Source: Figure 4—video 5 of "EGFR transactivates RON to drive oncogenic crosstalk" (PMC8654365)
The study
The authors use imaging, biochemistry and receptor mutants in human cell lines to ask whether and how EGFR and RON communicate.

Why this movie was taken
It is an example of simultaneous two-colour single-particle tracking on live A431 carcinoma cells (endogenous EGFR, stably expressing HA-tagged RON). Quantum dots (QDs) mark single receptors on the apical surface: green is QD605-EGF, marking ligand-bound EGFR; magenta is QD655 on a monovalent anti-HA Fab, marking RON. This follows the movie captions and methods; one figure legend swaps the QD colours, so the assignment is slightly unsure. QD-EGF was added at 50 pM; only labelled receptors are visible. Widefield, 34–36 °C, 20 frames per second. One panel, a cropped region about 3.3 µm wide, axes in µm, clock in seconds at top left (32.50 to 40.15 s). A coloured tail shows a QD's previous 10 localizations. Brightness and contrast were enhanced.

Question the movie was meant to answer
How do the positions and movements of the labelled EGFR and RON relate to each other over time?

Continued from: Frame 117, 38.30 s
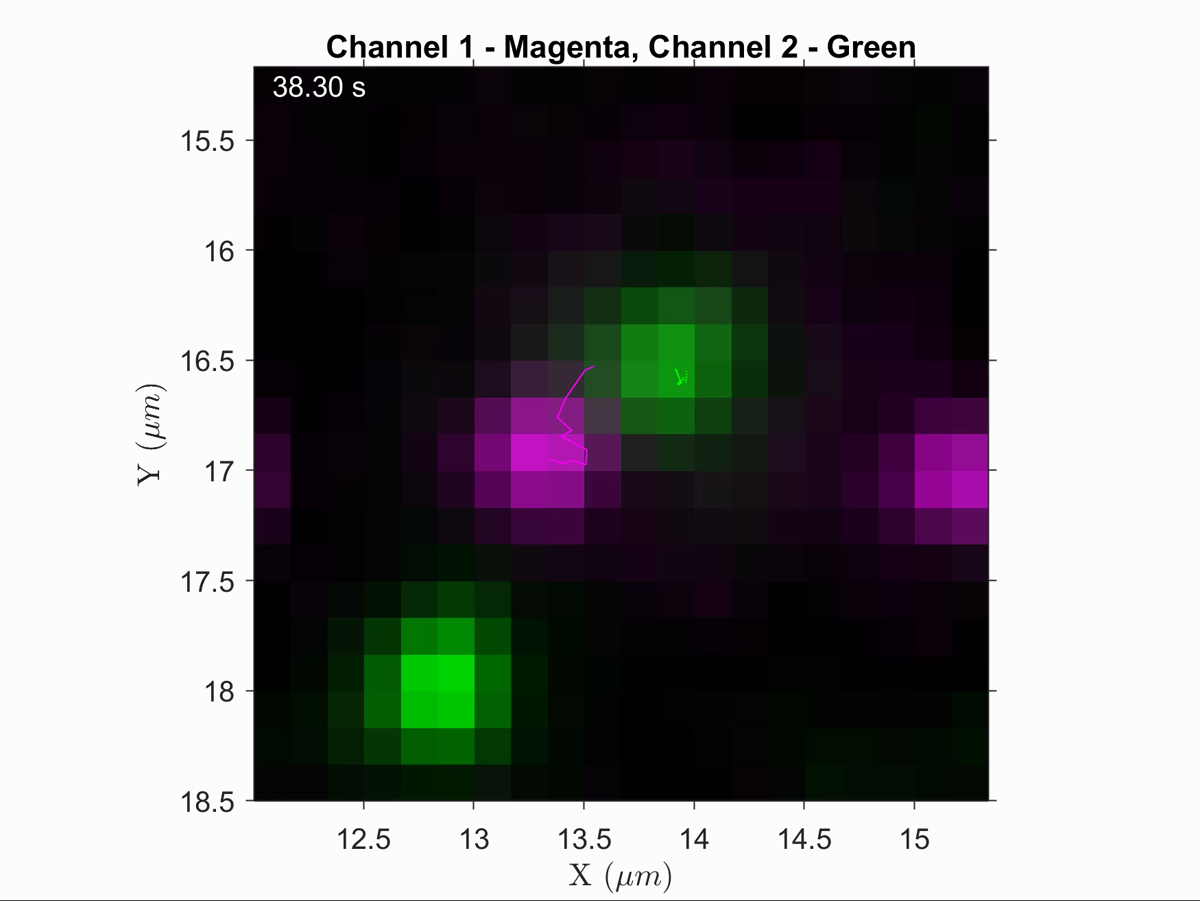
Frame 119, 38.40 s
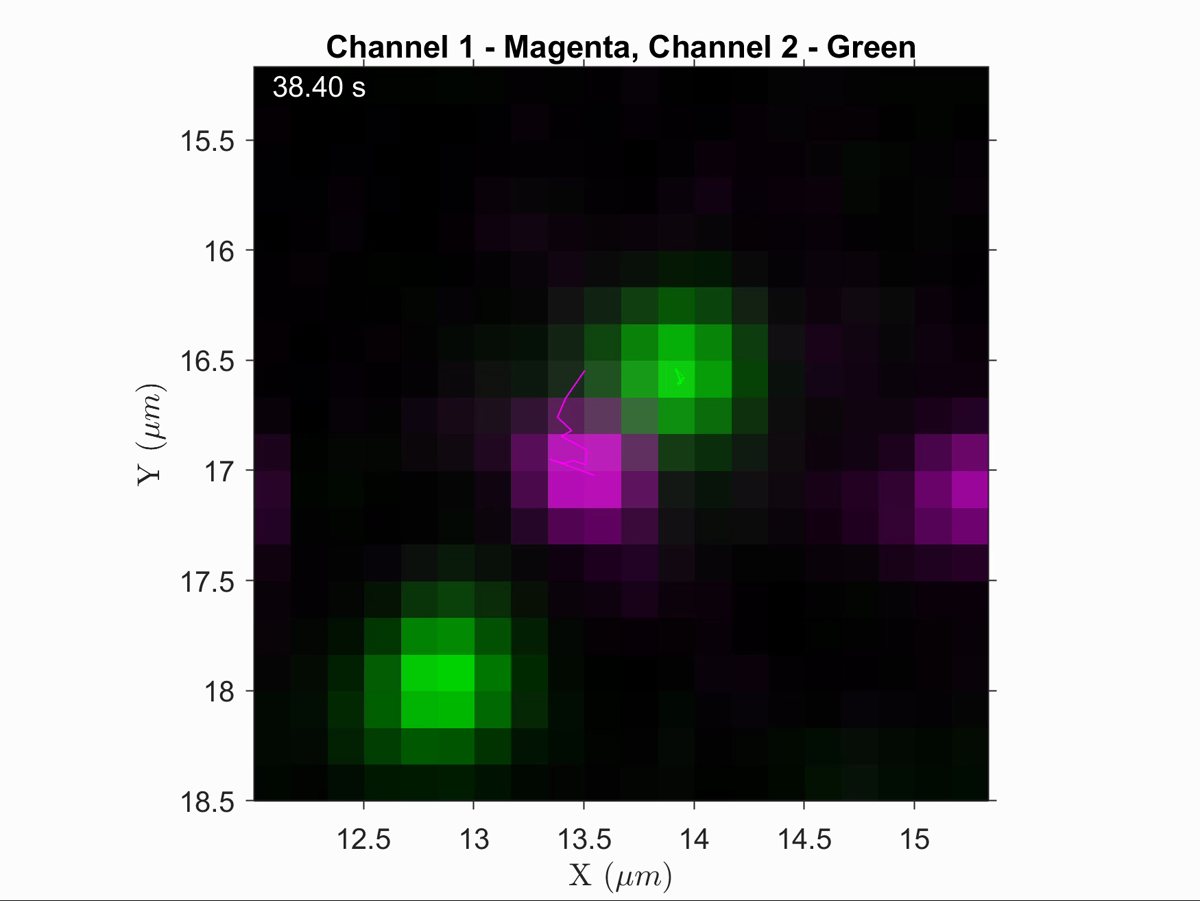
RON reverses course and jumps back toward the upper EGF-bound EGFR, but stays dissociated from it. It barely moves through 38.35 s, then takes a single step of nearly 0.2 µm by 38.40 s, cutting the distance to EGFR from about 0.7 to 0.6 µm. This step clearly exceeds localization error. It is about twice the typical 50 ms step of 0.09 µm expected at the roughly 0.04 µm²/s estimated earlier, which a freely diffusing receptor should make now and then, though a brief release from a hold would look the same.

The slow outward drift I favoured at 38.30 s now looks like part of a random walk. The step lands near ground RON covered moments ago, so a loose corral remains possible, and nothing indicates attraction to EGFR.

EGFR brightens while its track stays within about 0.1 µm, which supports localization error or local jitter, not release, as the cause of its last small step. It remains held about 1.3 s after RON left. The lower EGFR and the neighbouring RON show no clear displacement.

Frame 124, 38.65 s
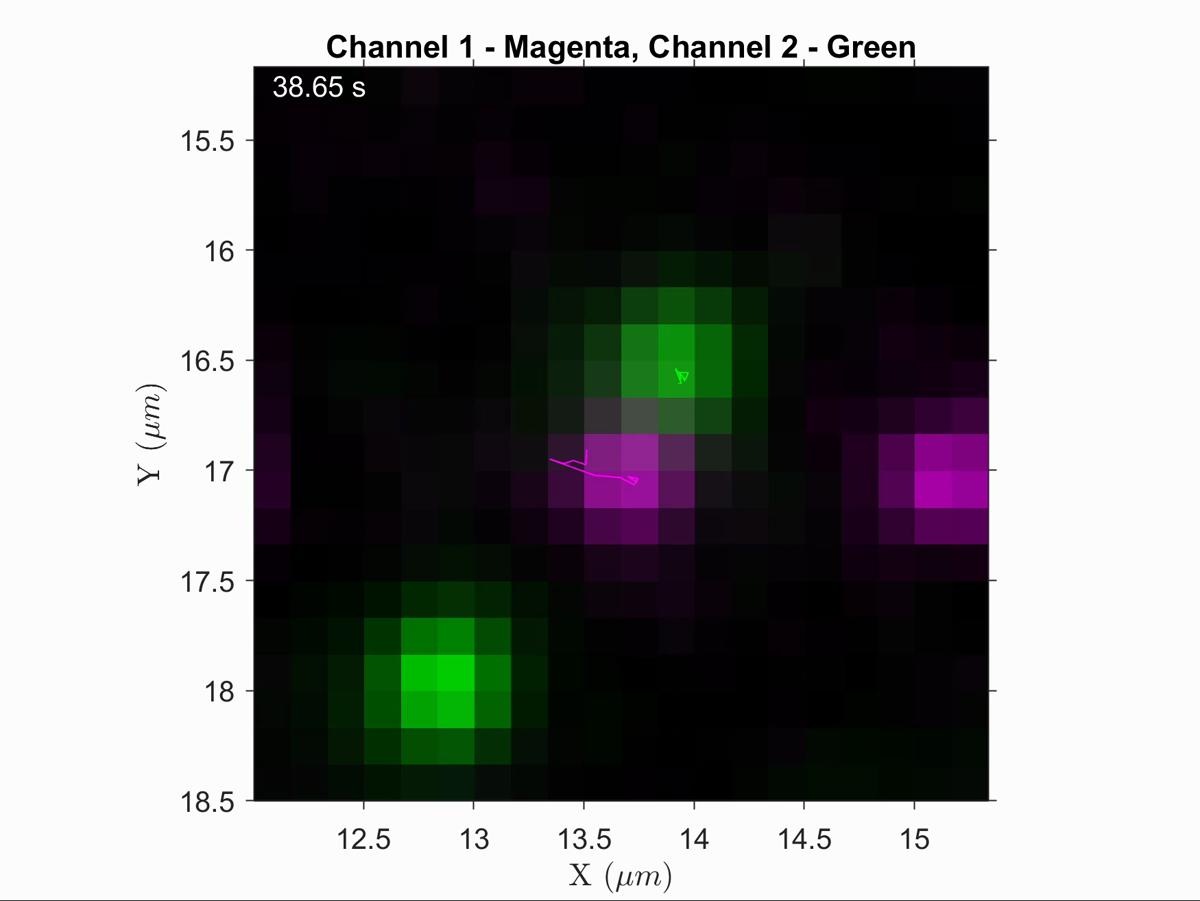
RON slides about 0.2 µm sideways and then stalls, still apart from the upper EGF-bound EGFR. The move comes in two steps between 38.40 and 38.50 s. RON then stays within roughly 0.05 µm through 38.65 s, ending about 0.5 µm from EGFR. Most of its path passes alongside EGFR, so the slightly shorter distance is no sign of recapture.

These steps carry RON beyond the patch where it had recently been looping, which weakens the idea of a tight corral there. The stall is more telling: three successive tiny steps would be unusual at a constant 0.04 µm²/s, so RON may alternate between freer diffusion and brief holds by cortical actin or an unseen partner. A single coefficient for its whole path is therefore probably too simple.

EGFR still jitters within about 0.1 µm, without matching RON's slide, about 1.5 s after they separated. The lower EGFR stays in place.

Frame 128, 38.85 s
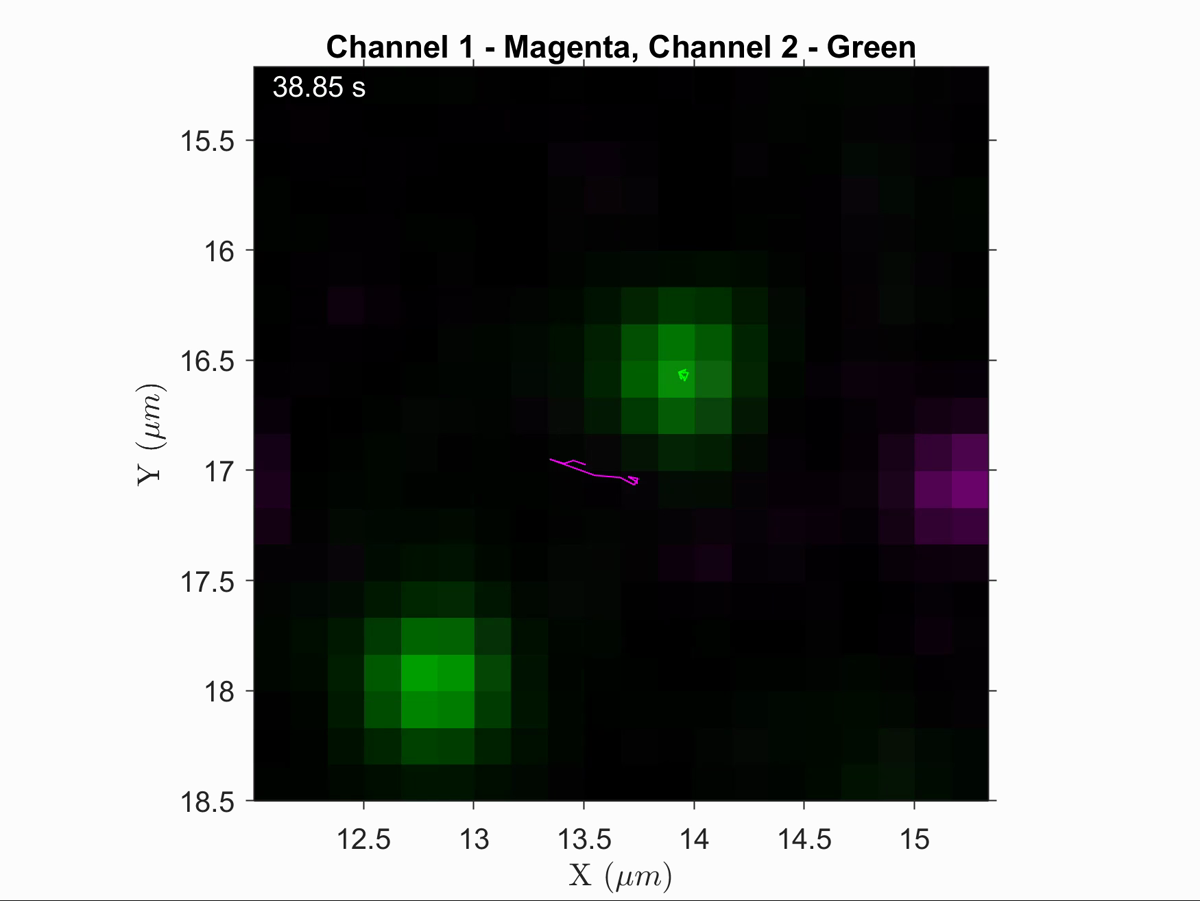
RON holds its stalled position about 0.5 µm from the upper EGF-bound EGFR until its QD goes dark, so its next move can't be seen. Its signal stays in place through 38.80 s while fading over the last two frames, then vanishes at 38.85 s. The stall has therefore lasted about 0.3 s, which strengthens the case for a brief hold by cortical actin or an unseen partner. The last part rests on a dim spot to which the track adds no clear steps. Fading in place, without broadening or travel, suggests blinking. Internalization can't be excluded until RON's label returns.

RON has not visibly rejoined EGFR about 1.7 s after leaving. With its label dark, that can't be tested from here, although crossing 0.5 µm within one frame would be unlikely at its earlier mobility.

EGFR's track tightens to roughly 0.05 µm, so it remains firmly held without this RON. The neighbouring RON brightens, then dims sharply in place, while the lower EGFR keeps its site.

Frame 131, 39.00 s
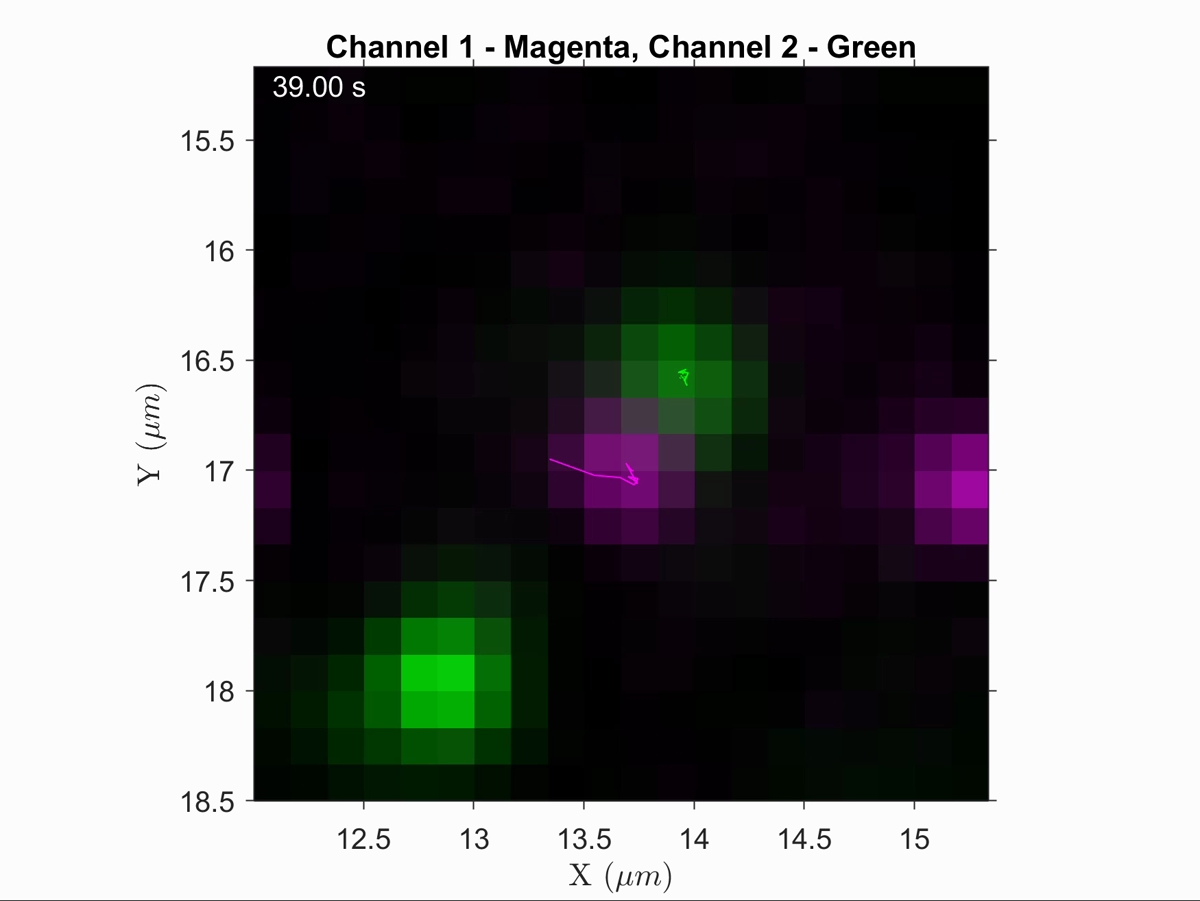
RON is still dissociated from the upper EGF-bound EGFR, and its label returns almost exactly where it went dark. It is faint at 38.90 and 38.95 s, then bright at 39.00 s, about 0.5 µm from EGFR. Recovery at the same site makes blinking the best explanation for the dark frame and argues against the internalization I could not exclude at 38.85 s.

RON's track gains a step of only about 0.1 µm toward EGFR, placed while the label was dim and so no sign of recapture. RON has now stayed near this spot for about 0.5 s, far longer than expected at its earlier mobility, which strengthens the case for a temporary hold by cortical actin or an unseen partner. The hold lies outside contact range of the labelled EGFR, so that receptor is not what slows RON here.

EGFR still jitters within about 0.1 µm, roughly 1.85 s after RON left, and dims slightly in place. The lower EGFR and neighbouring RON brighten without moving.

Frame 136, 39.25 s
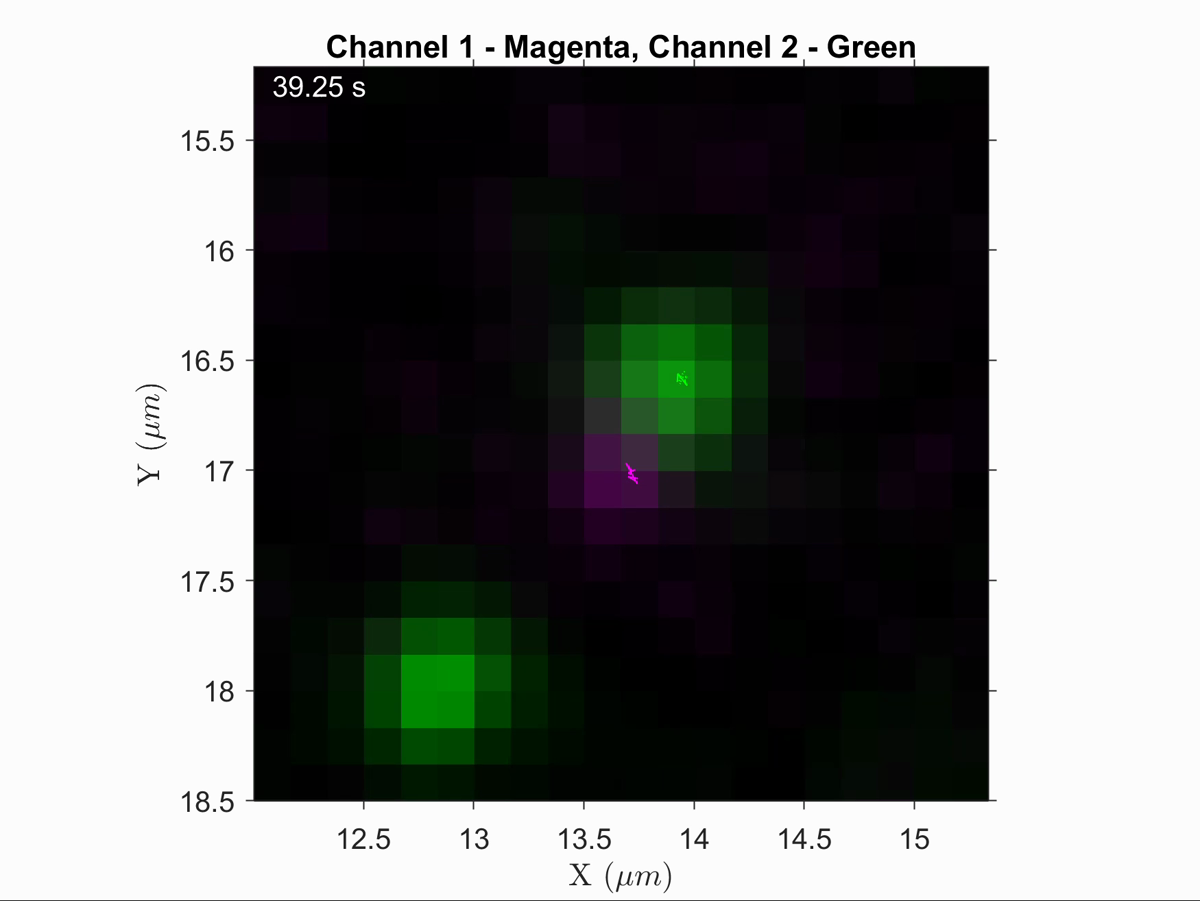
RON stays put about 0.5 µm from the upper EGF-bound EGFR, so its temporary hold now looks much firmer. As the steps of its earlier slide leave the track, only a cluster about 0.1 µm across remains. Much of this interval has a bright label, so the hold no longer rests mainly on dim positions. RON has been near this spot for roughly 0.75 s, in which diffusion at its earlier rough 0.04 µm²/s would typically carry it about 0.35 µm. The same receptor can therefore be mobile and then nearly still, probably through cortical actin or an unlabelled partner. Its last step toward EGFR led nowhere and was probably localization error.

EGFR also jitters within about 0.1 µm, roughly 2.1 s after RON left. Two stationary receptors this far apart could sit in one larger membrane domain, but nothing here shows a link.

RON dims in place by 39.25 s, and the neighbouring RON goes dark by 39.20 s. Blinking is likely, since EGFR stays visible in place.

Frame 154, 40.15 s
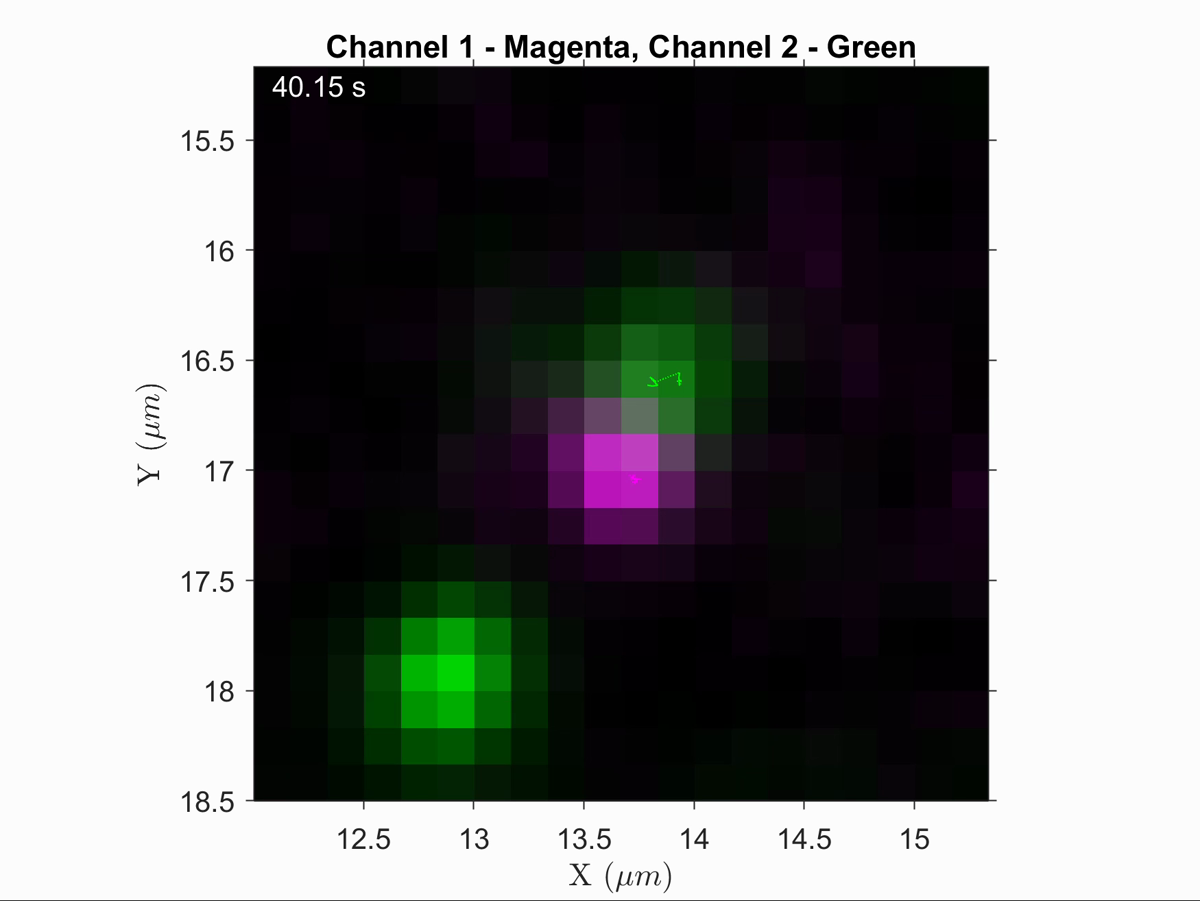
RON stays held about 0.4–0.5 µm from the upper EGF-bound EGFR, with no sign of re-association by the movie's end, about 3 s after it left. Its QD recovers by 39.30 s and stays mostly bright apart from a dip at 39.80 s, while its position scatters by only about 0.02 µm, the localization limit. RON has now been held for roughly 1.65 s, when diffusion at 0.04 µm²/s would typically carry it about 0.5 µm. A stable hold by cortical actin or an unlabelled partner is therefore likely, though which is unknown.

EGFR moves instead. Its spot steps sideways by about 0.1 µm at 39.40 s, stays there for about eight frames, then shifts back partly and slightly nearer to RON, to about 0.37 µm, as it dims. The lower EGFR makes no such step, so this is not cell or stage drift. EGFR may have hopped within a loose zone, or a second, unresolved EGF-bound receptor may now dominate the spot. The shift alone is no sign of recapture.

The neighbouring RON does not return beyond faint flickers, so it is in a long dark state or has left.

Overall, this RON shared EGFR's site for about 4 s, then separated, wandered and was held elsewhere. That fits a reversible complex, but co-confinement without binding remains possible.

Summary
EGFR and RON are receptor tyrosine kinases that diffuse in the A431 apical membrane, and partners, larger complexes or cortical actin can slow them. A real complex should keep a labelled pair together for longer than a chance encounter. At 32.50 s two EGF-bound EGFRs are visible, neither with a visible RON. From 32.90 s a RON label repeatedly appears at the upper EGFR, most continuously from 36.10 to 36.95 s. Its dark gaps are probably QD blinking. While there, RON shifts by up to about 0.1 µm beside a steadier EGFR. By 37.00 s RON steps off by nearly 0.2 µm. It wanders at roughly 0.04 µm²/s to about 0.55–0.6 µm away by 37.75 s and about 0.7 µm by 38.30 s, then jumps back by nearly 0.2 µm at 38.40 s, much like a random walk. From about 38.50 s it is held, mostly 0.4–0.5 µm from EGFR, until 40.15 s, without visibly rejoining. The upper EGFR stays within about 0.1 µm of its site with or without RON, until it steps about 0.1 µm sideways at 39.40 s. The lower EGFR also stays local and never shows a RON.

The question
The movie answers the question partly. One labelled RON shares the site of an EGF-bound EGFR for about 4 s (32.90–36.95 s; clear at 36.65 s), then separates (37.00–37.15 s). It moves independently while EGFR stays local (37.75, 38.40 s) and remains apart at 40.15 s. Prolonged overlap followed by departure fits a reversible EGFR–RON complex. Direct binding is not shown. In a companion movie of a long-lived EGFR–RON pair, the two receptors' steps are strongly correlated (about 0.8) and their separation varies by a similar 0.05 µm, so small offsets do not exclude a complex. Here the steps are uncorrelated, but EGFR's are at the localization limit, so joint motion can't be tested. A shared confinement zone or a bridging scaffold could produce the same overlap; in other carcinoma cells, EGFR and RON both coprecipitate with syndecan-4 [PMC9190016]. Blinking leaves gaps in RON's identity, and this is a single event without a clear arrival, so its full lifetime is unknown.

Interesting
1. RON switches between nearly still and mobile, then is held again away from EGFR. Cortical actin or an unlabelled partner could hold it. In other cells EGFR alternates between free, confined and immobile states lasting about 0.5–1 s [PMC4648588], and RON may do the same. I am fairly confident of the switch, but not of the cause. Hidden-Markov analysis of many tracks, with mild actin disruption or kinase inhibition, would test this.

2. The upper EGFR stays held after RON leaves, so this RON is not needed to keep it there. In other work, oligomerization and clathrin confine ligand-bound EGFR [PMC10170156]. An unseen EGFR partner, a clathrin-coated pit or the cortex might hold it here; the 0.1 µm step at 39.40 s makes a rigidly stuck QD less likely, unless two EGF labels share the spot. I am confident that it stays local, less so why. Imaging it with a clathrin or actin marker, and testing dimerization-deficient EGFR, could distinguish these.

3. RON's second hold lies only about 0.4–0.5 µm from EGFR, perhaps inside a larger domain with separate binding sites. This is speculative, since one random walk could end there by chance. Mapping where many RON tracks stop relative to EGFR, against randomized positions, would test it.

